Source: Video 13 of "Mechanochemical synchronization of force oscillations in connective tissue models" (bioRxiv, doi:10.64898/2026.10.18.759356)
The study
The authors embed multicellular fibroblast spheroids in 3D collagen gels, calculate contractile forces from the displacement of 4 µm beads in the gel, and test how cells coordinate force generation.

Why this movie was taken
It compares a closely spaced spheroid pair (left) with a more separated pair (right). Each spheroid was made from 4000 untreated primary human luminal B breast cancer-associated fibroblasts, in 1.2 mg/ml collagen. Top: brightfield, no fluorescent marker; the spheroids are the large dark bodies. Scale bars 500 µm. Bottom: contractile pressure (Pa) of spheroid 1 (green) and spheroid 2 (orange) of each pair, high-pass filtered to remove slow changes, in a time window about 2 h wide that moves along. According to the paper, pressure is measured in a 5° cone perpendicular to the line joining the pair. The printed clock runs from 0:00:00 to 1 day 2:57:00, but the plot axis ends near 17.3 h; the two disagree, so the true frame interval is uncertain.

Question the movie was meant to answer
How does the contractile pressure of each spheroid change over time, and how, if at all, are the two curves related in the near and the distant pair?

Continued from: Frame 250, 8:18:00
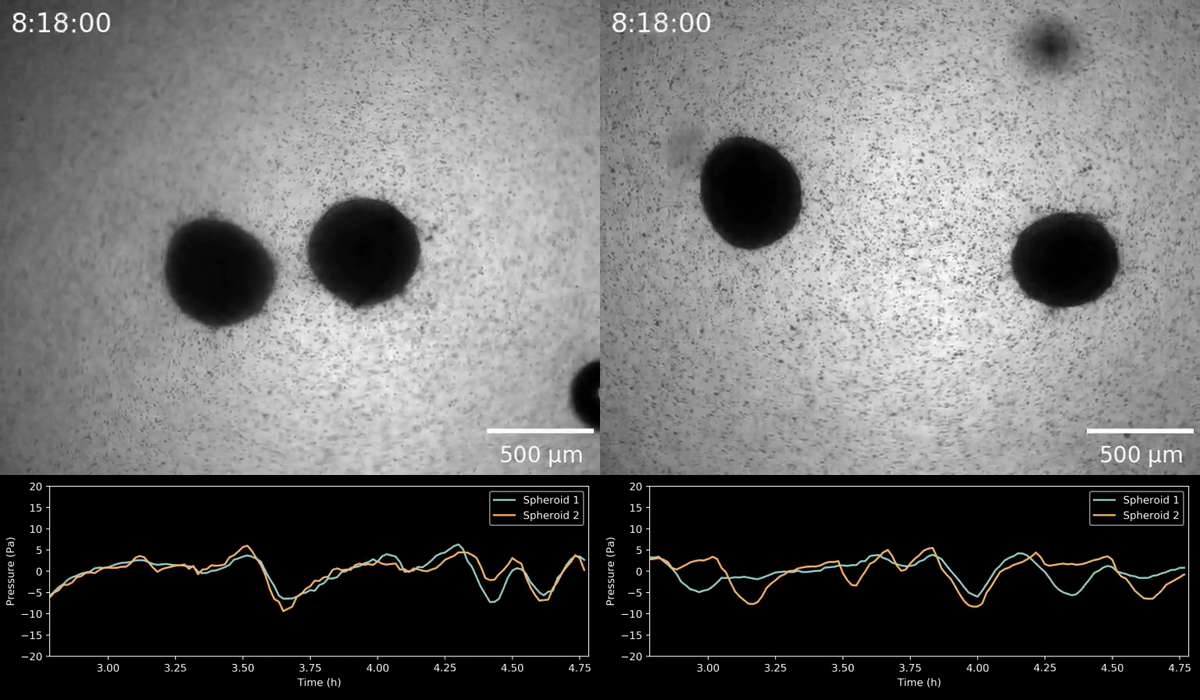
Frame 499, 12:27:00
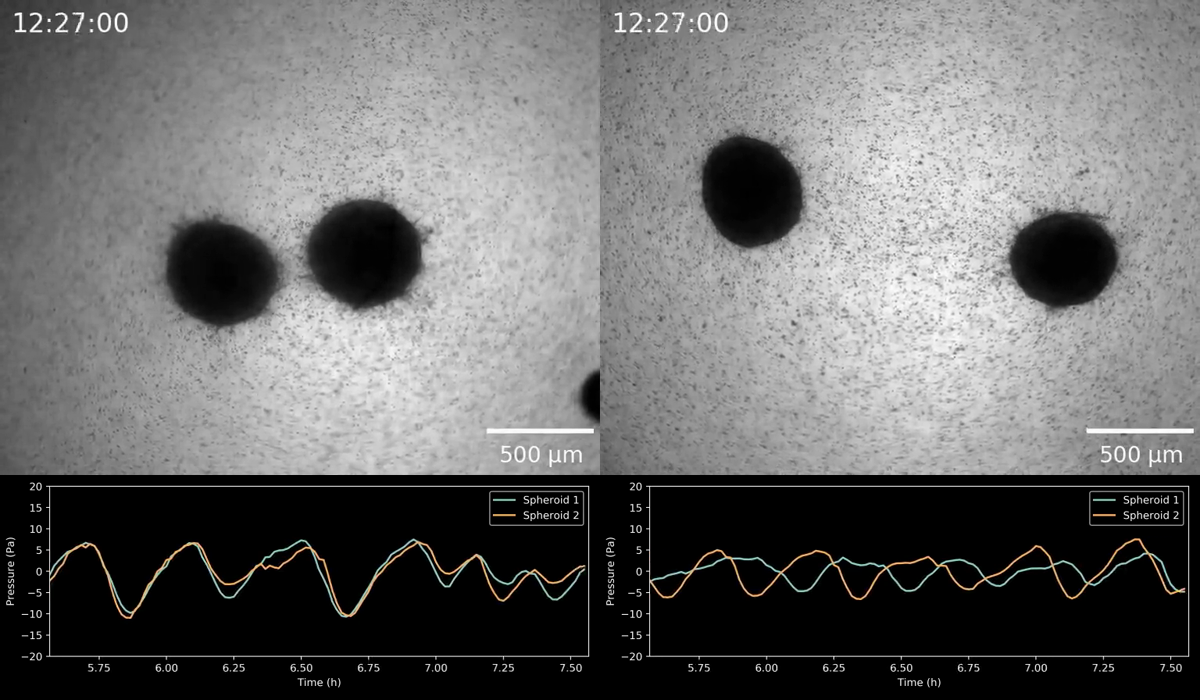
Contraction in both pairs has become rhythmic, with a cycle of roughly 0.4 h on the plot axis, but only the near partners cycle together. Near 5.9 and 6.7 h both drop to about −10 to −11 Pa within minutes of each other, then climb more slowly to about +7 Pa. This fits abrupt release and gradual rebuilding of actomyosin tension, probably coordinated through the collagen. Smaller dips after 7 h match less well in depth.

The distant spheroids keep a similar rhythm with smaller swings, so cycling does not need a close neighbour. They are nearly opposed around 6.2 h, but their timing slides until both fall near 7.5 h, as expected of independent oscillators with slightly different periods, though late synchronization is possible. The bead motion seen in the pictures between about 4:50 and 7:35 follows these same pressure curves, so plotted hours and clock hours are the same hours, and one cycle really takes about 20–25 minutes.

The near spheroids now bear short, spiky protrusions, probably invading fibroblasts, and their gap narrows to about 140 µm. The plotted pressures are about five hours older than this picture, from when the margins were at most slightly rough and the gap still exceeded 160 µm. No complete bridge is resolved, and cell contact is therefore an unlikely cause of the rhythm shown.

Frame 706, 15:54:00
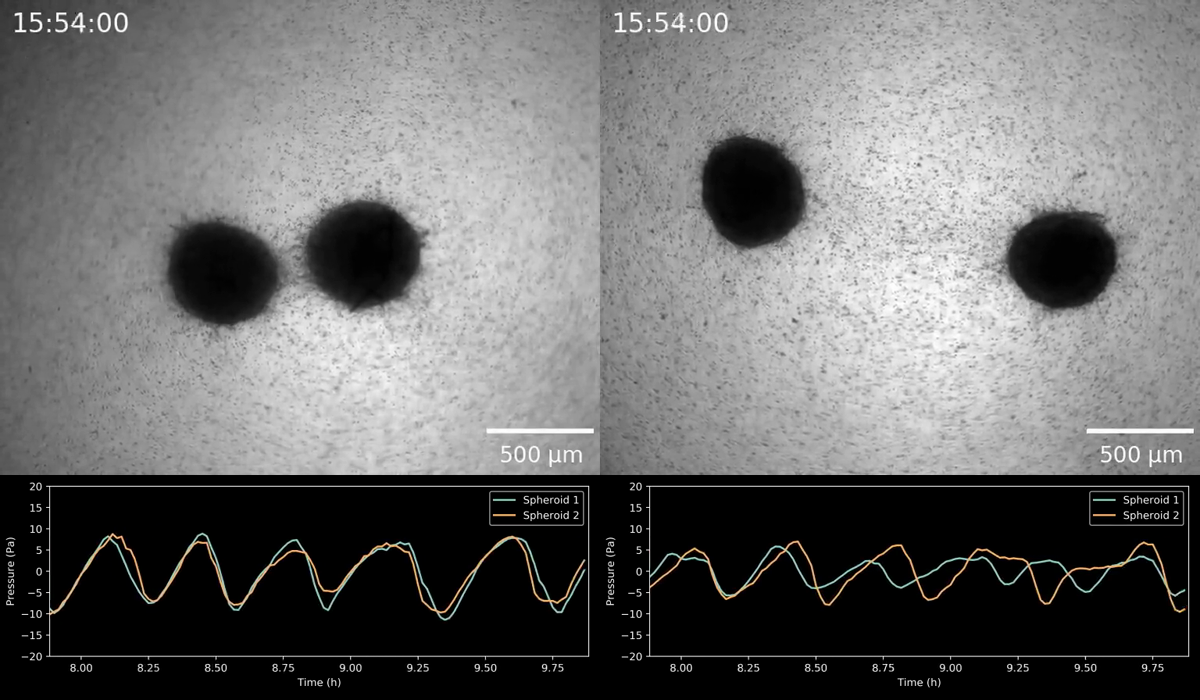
The near pair now behaves as a steady coupled oscillator: both fibroblast populations cycle every 0.3–0.45 h on the plot axis, from about +5 to +9 Pa down to −5 to −11 Pa. Their curves nearly overlap during the slow rebuild and separate slightly during the faster release. Spheroid 1 drops first near 8.1 h, but spheroid 2 does so near 9.3 and 9.65 h, each by only a minute or two. With no fixed leader, either population's loss of tension might trigger its partner's release through the collagen, though shared gel deformation remains possible.

The distant partners also cycle, falling together near 8.15 h, opposing each other near 8.8 h, and falling together again near 9.8 h. This drifting in and out of phase weakens the late-synchronization idea and supports mostly independent rhythms.

The near gap narrows only slightly, to about 125 µm, but it looks darker, probably from invading cells or compacted matrix. These pictures are five to six hours later than the plotted pressures, so contacts forming now could not have caused that synchrony. Beads flanking the near spheroids still pulse in step, so the coupling persists as the gap fills. The round dark body at the field's edge shrinks around a fixed centre and disappears, so it is probably a dissolving gas bubble rather than another spheroid.

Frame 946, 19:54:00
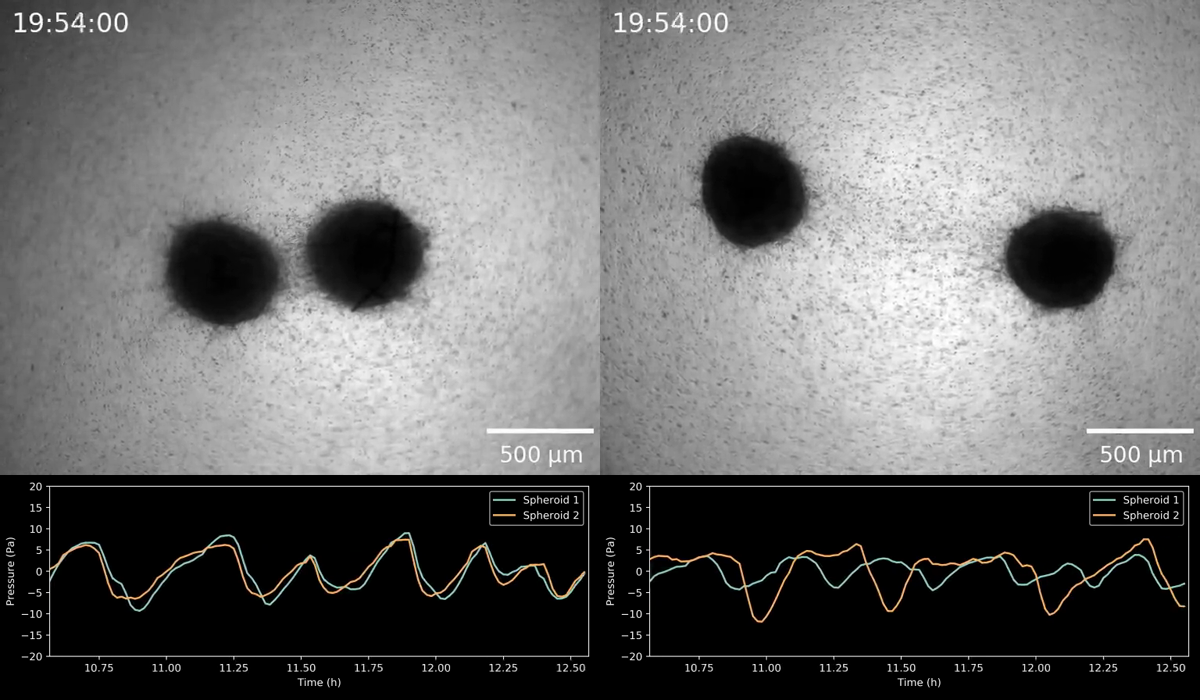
The near fibroblast populations stay synchronized even though their shared rhythm becomes irregular. Successive peaks are now 0.2–0.5 h apart on the plot axis and range from about +1.5 to +9 Pa, yet both spheroids make nearly every small and large swing together. Two independent clocks would hardly match such variable intervals, so each release of actomyosin tension is probably passed on, or triggered jointly, through the collagen. Spheroid 2 leads most releases by one or two minutes, but spheroid 1 appears to lead the last, so leadership is not fixed.

The distant partners follow different rhythms: spheroid 2 falls to about −8 to −12 Pa roughly every 0.5–0.6 h, whereas spheroid 1 makes shallower dips near −4 Pa about every 0.3–0.4 h. Their dips come within about 0.1 h of each other near 10.95, 12.0 and 12.5 h but not near 10.4 or 11.5 h. In the later pictures, beads beside the two distant spheroids move closely in step from about 17:10 to 18:40 and then less so, which hints at weak, intermittent long-range coupling.

The near spheroids bear slightly longer protrusions, and fuzzy material thickens in their gap of about 120 µm. This is some seven hours after the plotted pressures, so contact may help the pulses now visible in the gel but cannot explain the synchrony plotted here.

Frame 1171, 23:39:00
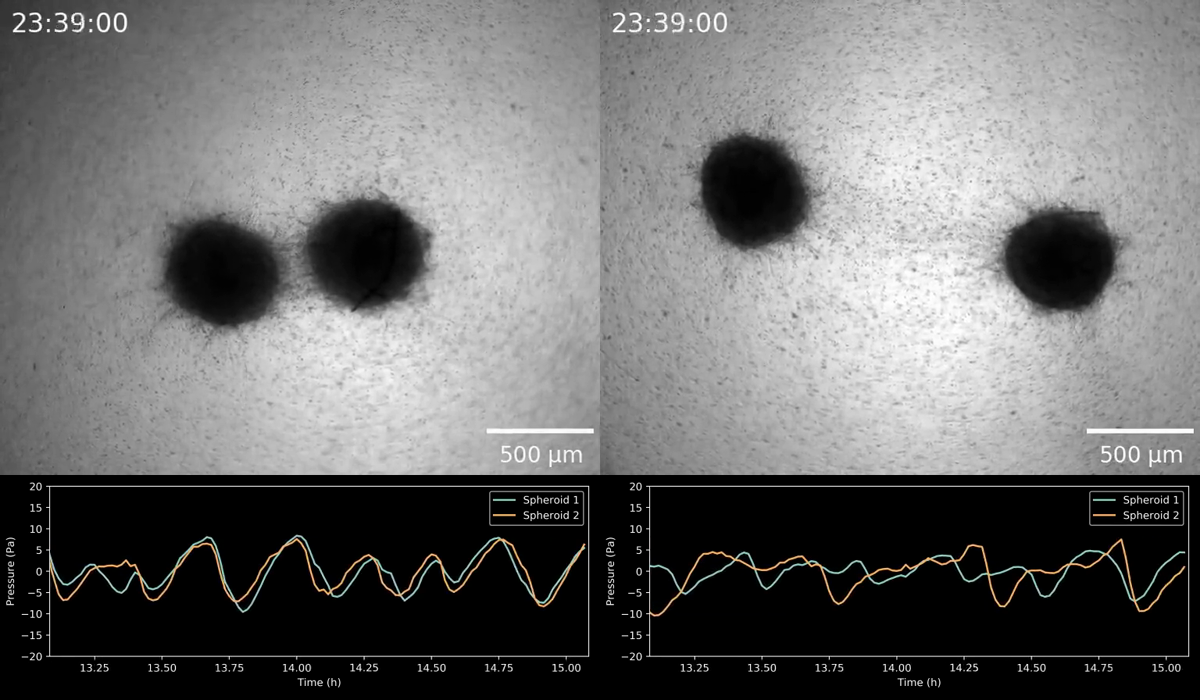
The near fibroblast populations stay coupled but not locked. Between about 13.25 and 13.4 h on the plot axis, spheroid 1 dips to −5 Pa while spheroid 2 holds near +1 to +2 Pa, so one population can release tension alone. They then rejoin, sharing six dips of about −2.5 to −9.5 Pa. Recovery from a brief mismatch fits two self-cycling populations pulling each other back into step, and is harder to explain if both measurements simply recorded the same gel deformation. Spheroid 2 leads most releases, spheroid 1 the last.

The distant partners mostly dip separately, then fall together near 14.9 h. The near pair also dips then, so chance or a common disturbance could explain it.

Invading protrusions lengthen slightly and the near gap stays roughly constant, yet beads flanking both spheroids still pulse in step in these late pictures, so synchrony does not depend on further approach. The plotted pressures are more than eight hours older, from when the protrusions were shorter. A faint streaked band between the distant spheroids, possibly tensed collagen or gathered beads, suggests that a matrix link alone may not ensure synchrony.

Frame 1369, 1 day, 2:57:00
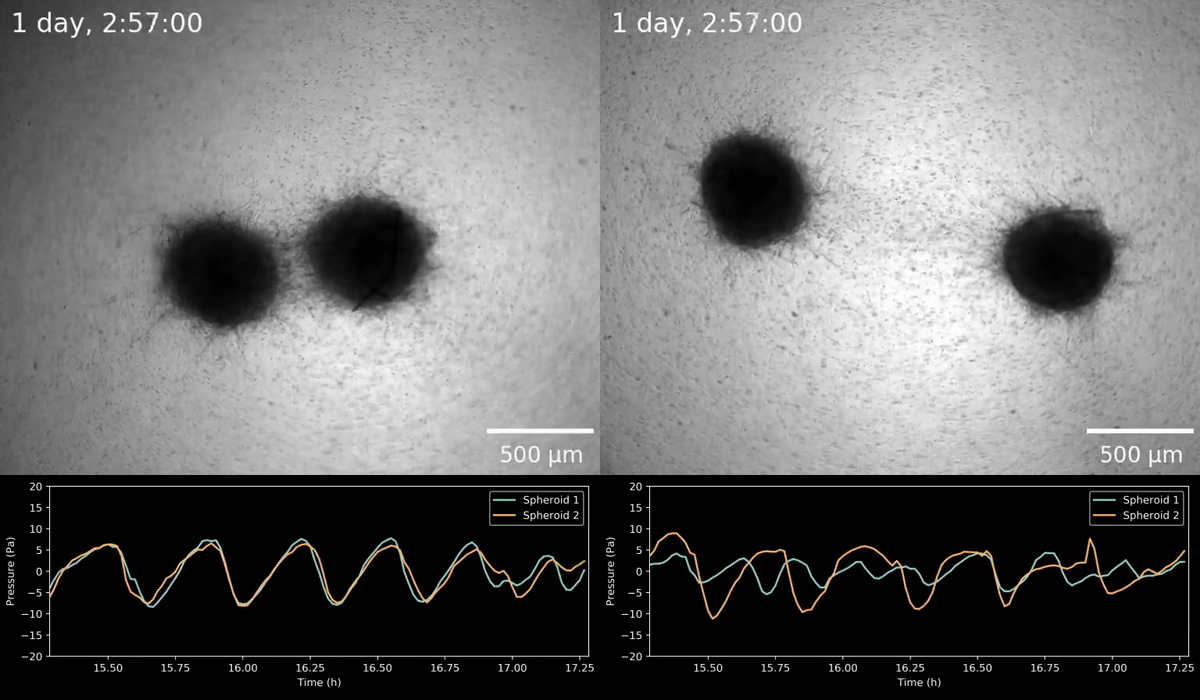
The near fibroblast populations lock tightly, then partly slip apart. From about 15.5 to 16.7 h on the plot axis, both swing from about +6 to +7.5 Pa down to −7 or −8 Pa and nearly overlap, keeping a steady cycle of 0.3–0.36 h after one longer cycle of about 0.43 h. Both populations take the long cycle and the return to short ones together, which suggests each one's release and rebuilding of actomyosin tension feeds back on its partner's. Spheroid 2 leads the release near 15.6 h, but spheroid 1 leads near 16.9 h, before the two diverge by several pascals near 17.2 h. Coupling is therefore strong but breakable, although filtering is less reliable at the record's end.

Distant spheroid 2 cycles strongly, with slow builds and sharp drops to −8 to −11 Pa before a weaker last dip, while spheroid 1 makes smaller, often quicker swings. They oppose each other near 15.85 h but fall together near 16.6 h, as drifting, at most weakly linked rhythms would.

The pressure record stops near 17.3 h, almost ten hours before this last picture. Beads flanking the near spheroids go on pulsing in step to the end, though by only about 2 µm. Invading protrusions lengthen slightly and the near gap barely changes. Collagen-borne tension probably links the near pair, and contact through the material filling their gap could add to it only late.

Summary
Each spheroid's fibroblasts probably pull on collagen through actomyosin and integrin adhesions, and the tensed gel can carry that pull to neighbours. Between clock 0:00 and 4:12 the near spheroids drew together (gap about 360 to 225 µm), while the distant pair stayed about 1 mm apart. Plotted hours and clock hours are the same: bead motion in the pictures follows the curves when read at equal times, and hardly at the rate the plot scrolls. The curves therefore trail the pictures, by about 2 h at 4:12 and almost 10 h at the end. On this common time base, pressure fluctuated by a few pascals for about 2.5 h, with a dip near 2 h in all four spheroids. Larger shared dips began in the near pair near 2.7 h, and from about 4.3 h it cycled roughly every 0.35–0.4 h. The near partners stayed mostly synchronized, with brief mismatches, while the distant partners drifted in and out of phase. Near-pair synchrony was present while the spheroids were smooth-edged and about 200 µm apart. Short protrusions were clear by 12:27, and fuzzy material later filled the gap of about 110 µm, so matrix tension is the likelier origin of the coupling and contact could only add to it late.

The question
Contractile pressure changed from small fluctuations to repeated swings, commonly between about +5 and −10 Pa around each spheroid's slow trend. The near curves became closely related (correlation about 0.9 from 2.7 h on), rising and falling within a minute or two of each other without a fixed leader. The distant curves oscillated too, but were only weakly related (about 0.2, slightly above chance), sometimes opposed and sometimes aligned. Spheroids of different pairs were essentially unrelated, which argues against a common disturbance as the cause of the rhythm.

The movie answers partly. The contrast is clear, but it rests on one pair per spacing. Shared gel deformation, filtering and the lack of a pressure record after 17.3 h limit claims about mechanism.

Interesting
1. Contraction often builds slowly and releases faster, most clearly in distant spheroid 2. This could be a relaxation oscillator in which tension triggers its own release. I am confident of the shape, because beads around a lone spheroid in another movie of the study trace the same sawtooth, but not of the cause. Test with calcium or RhoA reporters, and graded myosin or ROCK inhibition.

2. Rhythm is weak at first and develops in both pairs, and the lone spheroid cycles at about 0.4 h too, so it needs no neighbour. It perhaps requires matured adhesions or a stiffened matrix. I am fairly confident of the onset. Test with different collagen stiffness, and blocked adhesion or invasion.

3. Beads beside the distant spheroids move in step between about 17:10 and 18:40, after the plotted record ends, then less so. Weak coupling across about 1 mm of collagen may sometimes catch, or gel deformation may simply be shared, since beads midway follow both. My confidence is low, with one such spell. Test with many pairs at graded spacing, and by cutting the gel between partners.

